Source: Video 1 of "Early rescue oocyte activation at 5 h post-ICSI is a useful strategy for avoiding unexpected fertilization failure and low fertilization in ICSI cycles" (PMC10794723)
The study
The authors use time-lapse imaging of human oocytes after intracytoplasmic sperm injection (ICSI, one sperm injected into each mature oocyte) to judge fertilization early, and test early rescue oocyte activation (EROA) in oocytes judged unfertilized.

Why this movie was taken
The text cites it for the EROA procedure. Two panels are labelled: left, "Conventional ICSI oocyte"; right, "EROA oocyte". In EROA, oocytes without a second polar body (Pb2) at 5 h after ICSI are placed in 10 µmol/L ionomycin, a calcium ionophore, for 10 min, washed and returned to the incubator. Arrows labelled "pb1" presumably mark the first polar body. Greyscale transmitted light, no fluorescent marker; Primo Vision incubator, 37°C. The study took images every 5 min. No clock or scale bar is seen in the frames supplied; whether the two panels are time-aligned is not stated.

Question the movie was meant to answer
How do a conventional ICSI oocyte and an EROA oocyte behave over time, and do they differ?

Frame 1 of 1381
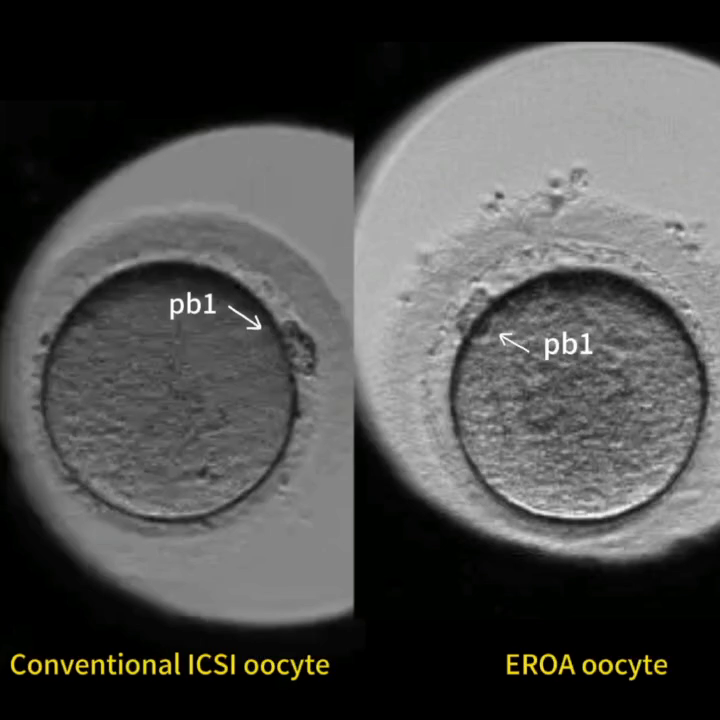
Each panel holds one human egg inside its glycoprotein coat, the zona pellucida, with the first polar body (pb1) in the perivitelline space between them. A mature egg waits at metaphase of meiosis II, held there by high CDK1–cyclin B activity and the APC/C inhibitor EMI2. Normally the injected sperm releases PLCζ, which drives repeated calcium rises through IP3 receptors. Calcium, acting through CaMKII, leads to destruction of EMI2 and then cyclin B, so the egg finishes meiosis, expels a second polar body (Pb2) and, hours later, forms maternal and paternal pronuclei. If that trigger fails, the egg stays arrested despite containing a sperm. Ionomycin bypasses the trigger by raising cytosolic calcium directly, usually as one large rise rather than oscillations; the comparison asks whether the rescued egg then follows the conventional course.

At this point neither egg shows completed meiosis: each is round, with a granular cytoplasm, no distinct pronucleus and only the marked pb1, lumpy and perhaps fragmenting, against its surface. That fits metaphase II arrest, but the spindle is invisible in transmitted light, so early anaphase cannot be excluded. Nor does the frame show whether the EROA egg has already met ionomycin.

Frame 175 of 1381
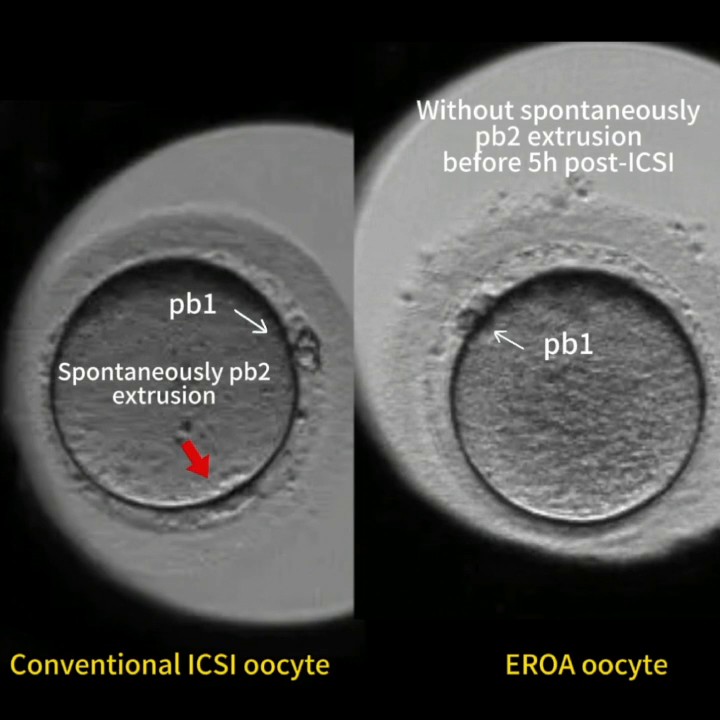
The conventional egg is beginning to leave meiotic arrest, while the EROA egg stays unchanged. About a quarter-turn from pb1, where the added arrow points, the conventional egg's smooth edge flattens slightly and a shallow strip of pale, granular material appears outside it. The label calls this spontaneous Pb2 extrusion; no separate rounded body is resolved yet, so it looks like an early stage. Underneath, cyclin B loss has probably let sister chromatids separate on a spindle anchored at that cortex, with RhoA-driven actomyosin contraction pinching off one set in very little cytoplasm. The distance from pb1 is unsurprising, since pb1 can shift in the perivitelline space and is an imperfect marker of the spindle.

The EROA egg keeps its round outline and only pb1, matching the label that it extruded no Pb2 before 5 h. That fits continued metaphase II arrest, but cannot distinguish inadequate sperm PLCζ from an egg that fails to respond.

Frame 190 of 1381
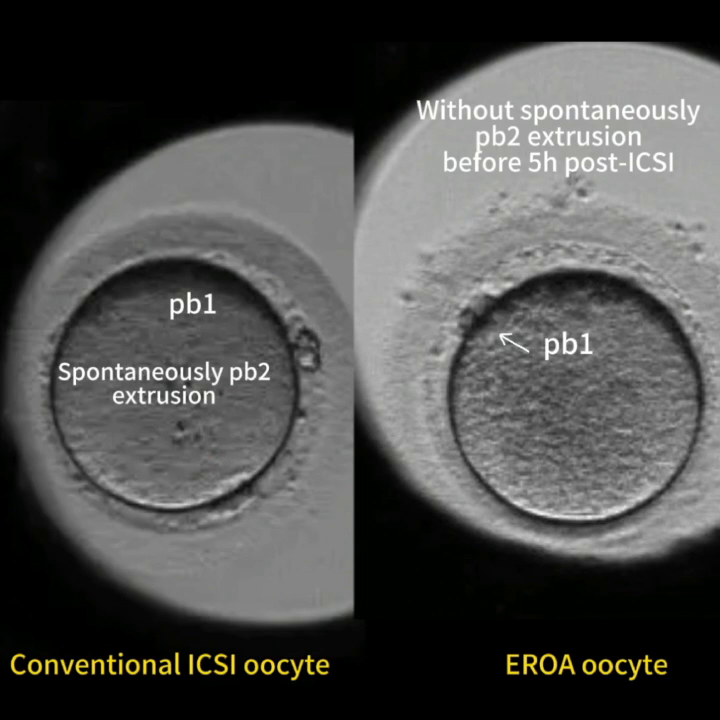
Neither egg moves visibly to a new stage over this short interval. The conventional egg keeps the slightly flattened cortex and the shallow strip of pale material outside it, about a quarter-turn from pb1. That local change persists, so it is unlikely to be flicker, but it has not grown into a distinct rounded Pb2. The egg is probably still partway through extrusion, with the actomyosin ring narrowing around the spindle midzone, although an already formed Pb2 lying flat or out of focus would look similar. The small cluster of dark granules in its cytoplasm has no bounding envelope or nucleoli, so it is not a pronucleus; none would be expected until the chromosomes decondense and rebuild nuclear envelopes after meiosis.

The EROA egg remains round with only pb1 beside it. Its cytoplasmic grain varies between images without a consistent direction, so nothing here indicates activation or a response to ionomycin.

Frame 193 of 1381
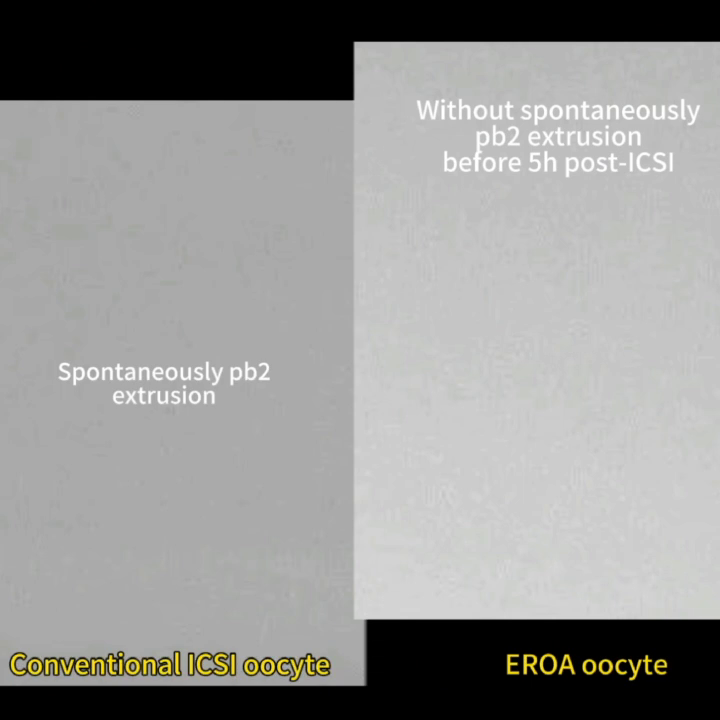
Neither egg can be followed here: both panels lose the egg, zona and polar body together and show only bare, evenly lit background. A living egg would not vanish this way, and lysis would leave a zona and debris, so the dish was probably lifted out of the microscope's view. Both panels blanking together suggests a shared Pb2 check at about 5 h, or editing that aligned the two records.

For the EROA egg, this gap is the likely window for ionomycin, though no treatment is shown. In other work, ionomycin carries calcium across membranes, emptying internal stores and letting calcium in from the medium, so cytosolic calcium would peak within minutes. The trigger would therefore go unrecorded, and only its slower consequences, such as Pb2 extrusion, could be seen later. The conventional egg's extrusion also remains unresolved. Handling may rotate both eggs, so a shifted pb1 afterward would not itself indicate activation.

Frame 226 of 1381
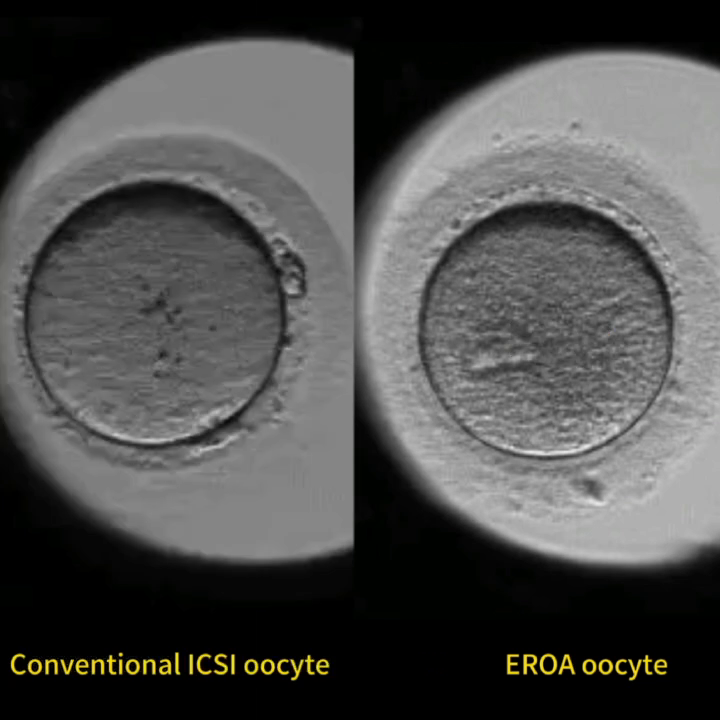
The EROA egg has now been through its activation treatment and returns intact, but shows no sign yet of finishing meiosis. The labels "EROA" and "Without EROA" over the empty views support the earlier reading that ionomycin was given in this gap. Its membrane is smooth and its outline round, so it has not lysed. No Pb2 is visible, and pb1 is no longer clear at its edge, probably turned out of focus by handling. A pale streak, not seen before the gap, now lies in the otherwise granular cytoplasm; handling may have rotated a vacuole or other inclusion into focus, and an effect of treatment cannot be excluded. The dark fleck below the egg lies out in the zona, so it is not a polar body. A lag is expected: calcium would rise within minutes, but cyclin B destruction, anaphase and cytokinesis take longer, often an hour or more in other work.

The conventional egg keeps pb1 and, about a quarter-turn away, the flattened cortex with pale material outside it. It therefore kept its orientation, and its extrusion site persists without a clearly rounded Pb2. Neither egg has a pronucleus.

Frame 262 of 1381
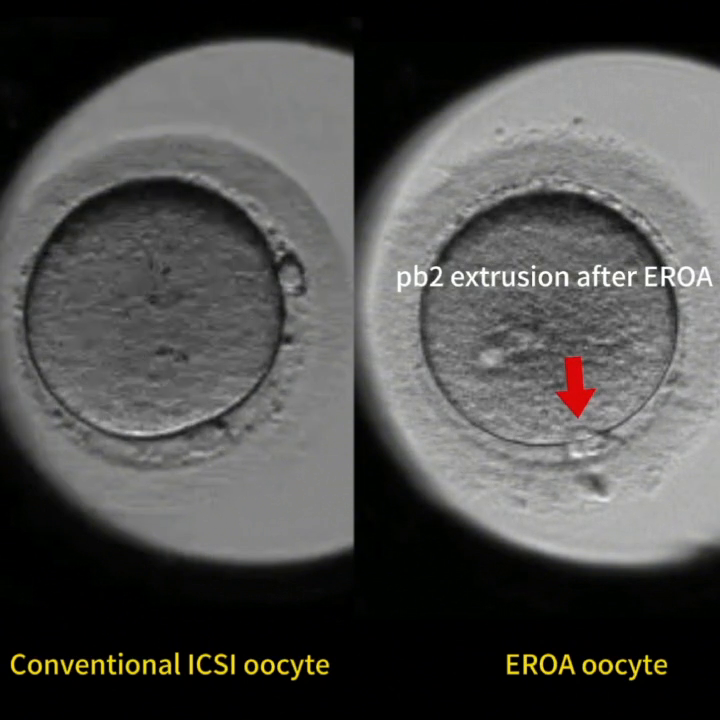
The EROA egg is finishing meiosis II: a small, pale, rounded body emerges abruptly from its previously smooth cortex, where the label marks Pb2 extrusion, and then stays there, becoming more irregular as the adjacent membrane flattens. Pb1 rotating into view is less likely, because the pale streak in the cytoplasm holds its position as the body appears. The egg also draws back slightly from the zona here, leaving room for it.

Such a sudden emergence fits anaphase on a cortical spindle followed by rapid actomyosin contraction, after ionomycin's calcium rise led to cyclin B destruction. It suggests the machinery downstream of calcium was competent and that the trigger was what was lacking. One egg cannot exclude late spontaneous activation, nor show that the sperm chromatin will respond.

The conventional egg's membrane sits slightly farther from the zona beside its extrusion site, but its Pb2 remains poorly resolved. Neither egg has a distinct pronucleus.

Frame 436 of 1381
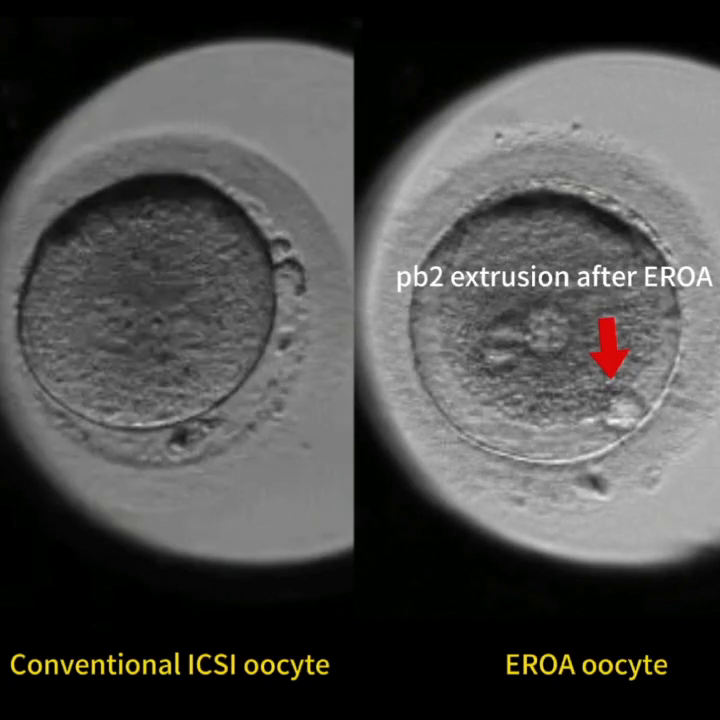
The EROA egg is moving from meiosis into interphase: a rounded, pale body with granular contents forms near its centre, faint at first and then sharper, fitting a pronucleus with nucleolar precursors. Low CDK1 activity, and probably falling MAPK activity, would let chromatin decondense and a nuclear envelope rebuild. Its parental origin is unknown. The paired pale streaks beside it predate Pb2 extrusion, so they are not convincing as a second pronucleus, though they could hide one.

Organelles also draw inward, leaving a clear cortical rim (halo), probably through microtubule-based transport, perhaps on a sperm aster. Meanwhile the egg's outline broadens slightly and Pb2 comes to overlap its face, probably as the egg relaxes or turns after cytokinesis; Pb2 is not clearly being reabsorbed.

The conventional egg makes the same inward shift more faintly, its centre darkening while its edge stays pale, so it is probably in interphase too. It draws back from the zona and a small rounded body now resolves at its extrusion site, supporting completed Pb2 extrusion. It shows no distinct pronucleus yet, but unknown panel timing prevents ranking their speeds.

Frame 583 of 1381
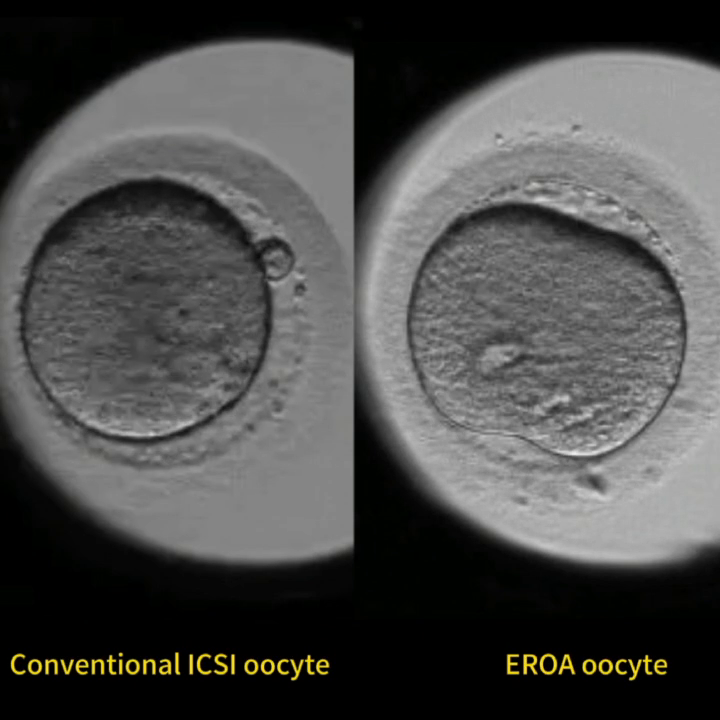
The EROA egg has passed through interphase into its first mitosis and is probably starting to cleave. Its central pronucleus, with clustered nucleolar precursors, persists for most of the interval, long enough for DNA replication, then disappears abruptly as the clear cortical rim fills with granules. Rising CDK1-cyclin B probably dismantled the lamina and pores, while reorganizing microtubules let organelles spread. The egg then flattens on one side and indents opposite, fitting RhoA-driven actomyosin contraction around an anaphase spindle, though a nondividing cortical contraction is not yet excluded. The adjacent pale patch outlasts the pronucleus, so it is more likely a vacuole or inclusion. With only one convincing pronucleus, paternal contribution remains uncertain, since parthenogenetic activation can also lead to cleavage. Pb2 thins to a streak, probably flattened or out of focus.

The conventional egg now shows pronuclei too, at low contrast: a rounded pale area near its centre holds several dark dots, probably nucleolar precursors, and a second pale area seems to lie against it with dots gathered along the shared border. Two pronuclei are probable, though the second is less certain. Pb1 becomes a clear sphere, while the body at the extrusion site thins and leaves view; in other human zygotes Pb2 can shrink, crawl or fragment [PMC11989818].

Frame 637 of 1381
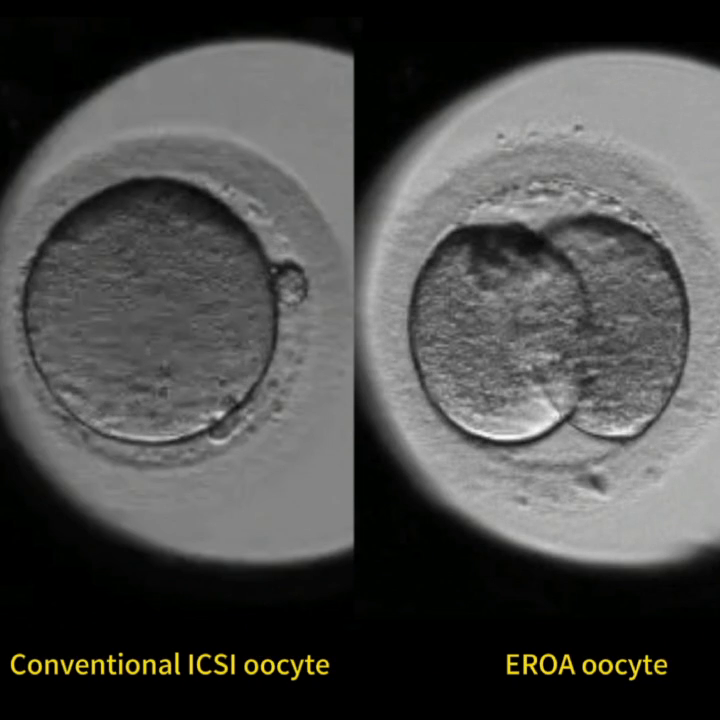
The EROA egg completes its first cleavage, so the indentation was a true furrow and not a passing cortical contraction. The furrow cuts through quickly, leaving two similarly sized oval blastomeres that meet along a pale boundary. They then settle more slowly: the deep clefts become shallower, the cells press together, and finally one overlaps the other. Cortical tension probably falls after cytokinesis while adhesion increases contact, with sliding or rotation producing the overlap. The pale inclusion stays in one blastomere beside the boundary. Dark material gathers near the cleft in the same cell's outline; clustered organelles or an overlying polar body could explain it. No daughter nuclei are distinct, and cleavage alone does not show that sperm DNA contributed.

The conventional egg, still one cell, now enters its first mitosis. The pale, dot-bearing pronuclear areas persist at first, then fade near the middle of the interval as the dark central granules spread out and the cytoplasm becomes even. This fits breakdown of the pronuclear envelopes, as in the EROA egg before its furrow. A flattened second body reappears at the site where Pb2 was extruded, about a quarter-turn from the persistent sphere. That favours Pb2, although a fragment of pb1 remains possible.

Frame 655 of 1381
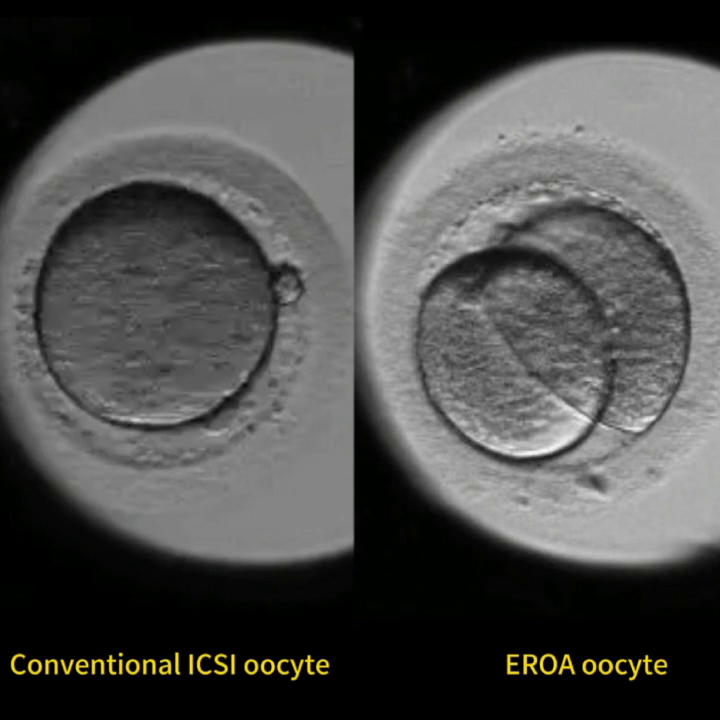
The EROA embryo stays at two cells while its blastomeres slide and tilt over each other, steadily rather than in one jump. The arc of one cell's edge lengthens through the other until it crosses most of that cell, so the overlap is two intact membranes seen in projection, not fusion. With the furrow closed, the cells are probably shifting inside the zona as cortical tension and adhesion rebalance, perhaps helped by gravity. The dark material thins into a curved band along the cell's upper rim, which makes shading in the tilted cleft more likely than the organelle cluster I suggested. No daughter nuclei are distinct, so the return to interphase is unconfirmed.

The conventional egg abruptly contracts by roughly 5% in diameter late in the interval, widening the perivitelline space while the zona stays put. Cortical tension with fluid loss could do this, possibly before cleavage, but a focus change is possible. Its second small body is lost from view, leaving Pb2 identity uncertain.

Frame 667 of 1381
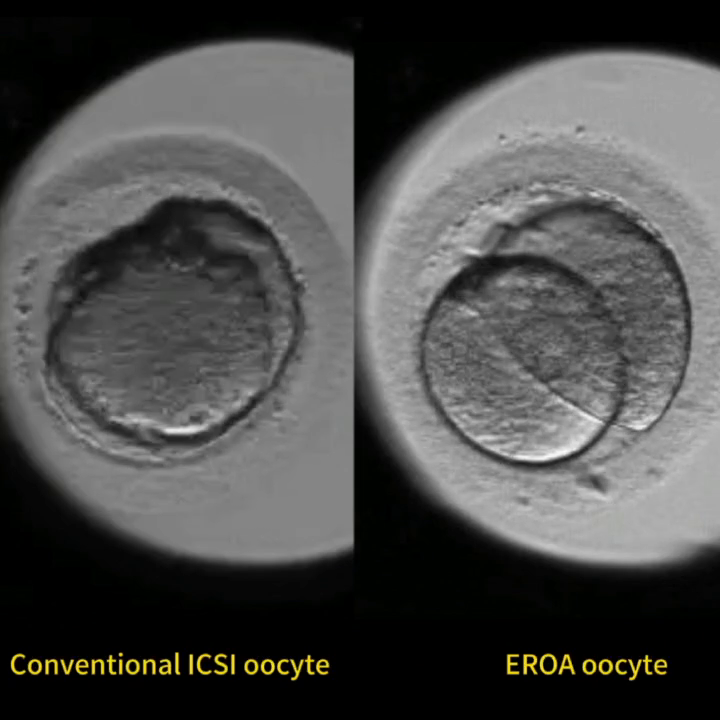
The conventional egg has most likely just divided, leaving two daughters stacked along the light path. Right after the contraction, two rounded outlines appear slightly offset: a dark area where they overlap is doubly thick, and paler crescents lie on opposite sides of it, each with its own outer edge. A furrow closing between stacked cells would be hidden from this view, so cytokinesis itself is not seen, but a buckling cortex alone would hardly give two nearly complete outlines. With the pronuclei already gone, division is the expected next step. The surface then becomes disturbed along one side of the overlap. Small pale blebs crowd there, and the outline turns angular and dips beside a rounded shoulder. Patchy RhoA-driven actomyosin tension around cytokinesis could pull in some regions while others bulge, and fragmentation may be starting. The small sphere slides over the cells and is lost among the blebs, which does not show reabsorption. No daughter nuclei are distinct.

The EROA embryo stays at two cells, with only slight further sliding and no distinct daughter nuclei. A small body in the cleft between its cells is clearly visible, probably a polar body or fragment.

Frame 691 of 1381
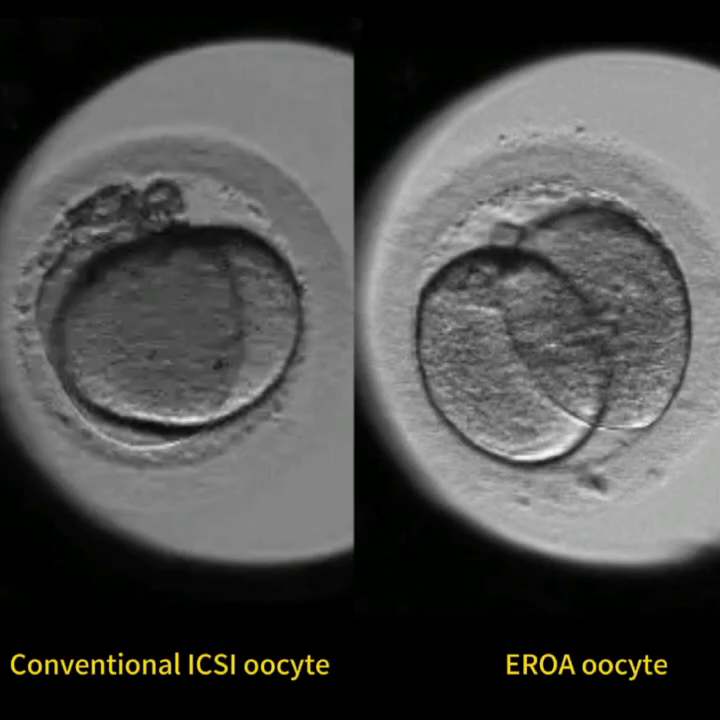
The conventional embryo, probably already two cells, is shedding cytoplasm as it settles. A cluster of small vesicles buds out early where its surface was blebbing, then spreads into the perivitelline space and ends in a distinct small sphere. Uneven actomyosin tension around cytokinesis probably pinched these fragments off, though a displaced polar body could lie among them. The cell surfaces then smooth into ovals, and a sharp internal edge separates the dark overlap from paler crescents, late on one at each side. This strengthens the reading of two blastomeres stacked along the light path, doubly thick where they overlap. No nuclei are visible inside either outline.

The EROA embryo keeps two blastomeres, but the front cell flattens along its upper side, its edge over the neighbour becomes broken and the overlap coarsens. A small round feature appears there, then blurs. This could be cortical ruffling before a second division, or further tilting; no furrow shows yet. The small body stays in the cleft, as a polar body or fragment caught between the cells would.

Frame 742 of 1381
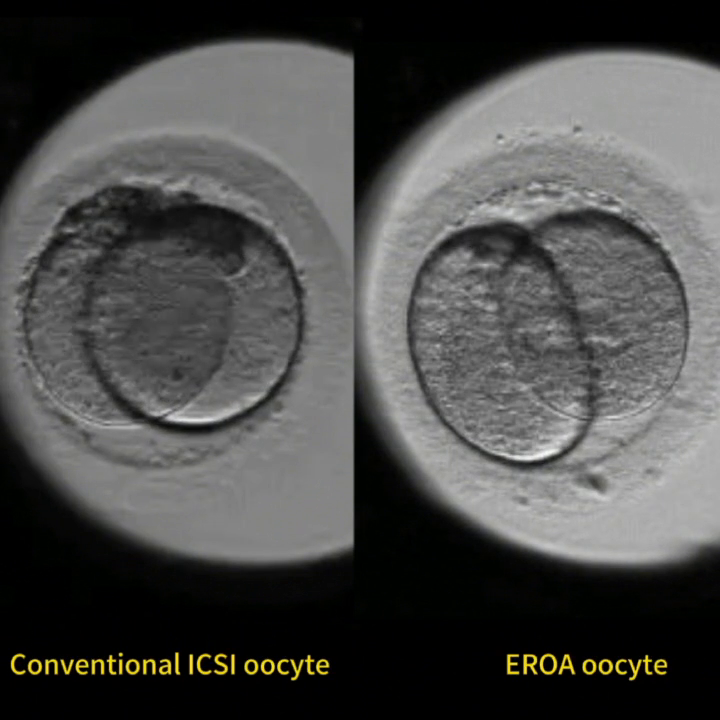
The conventional embryo is now clearly at two cells. Its blastomeres slide apart across the line of sight, quickly at first and then slowly, so two intersecting outlines open around a narrowing, doubly thick overlap. That confirms the stacked-cell reading. As after the EROA embryo's cleavage, falling cortical tension and renewed adhesion probably let the cells settle inside the zona. The shed fragments stay clustered at one side, while the clear sphere is lost among them and dark, lobed material spreads along the upper edge of the overlap, ending in a rounded body. Fragments squeezed between or over the cells would explain this; new budding is less certain.

The EROA embryo also stays at two cells. Its front cell lengthens late and its broken edge becomes a smooth, continuous oval, covering the small cleft body. Tilting, a temporary cortical unevenness, or elongation ahead of a second division could each produce this, and no furrow yet decides between them. Neither embryo shows distinct nuclei, so return to interphase remains unconfirmed.

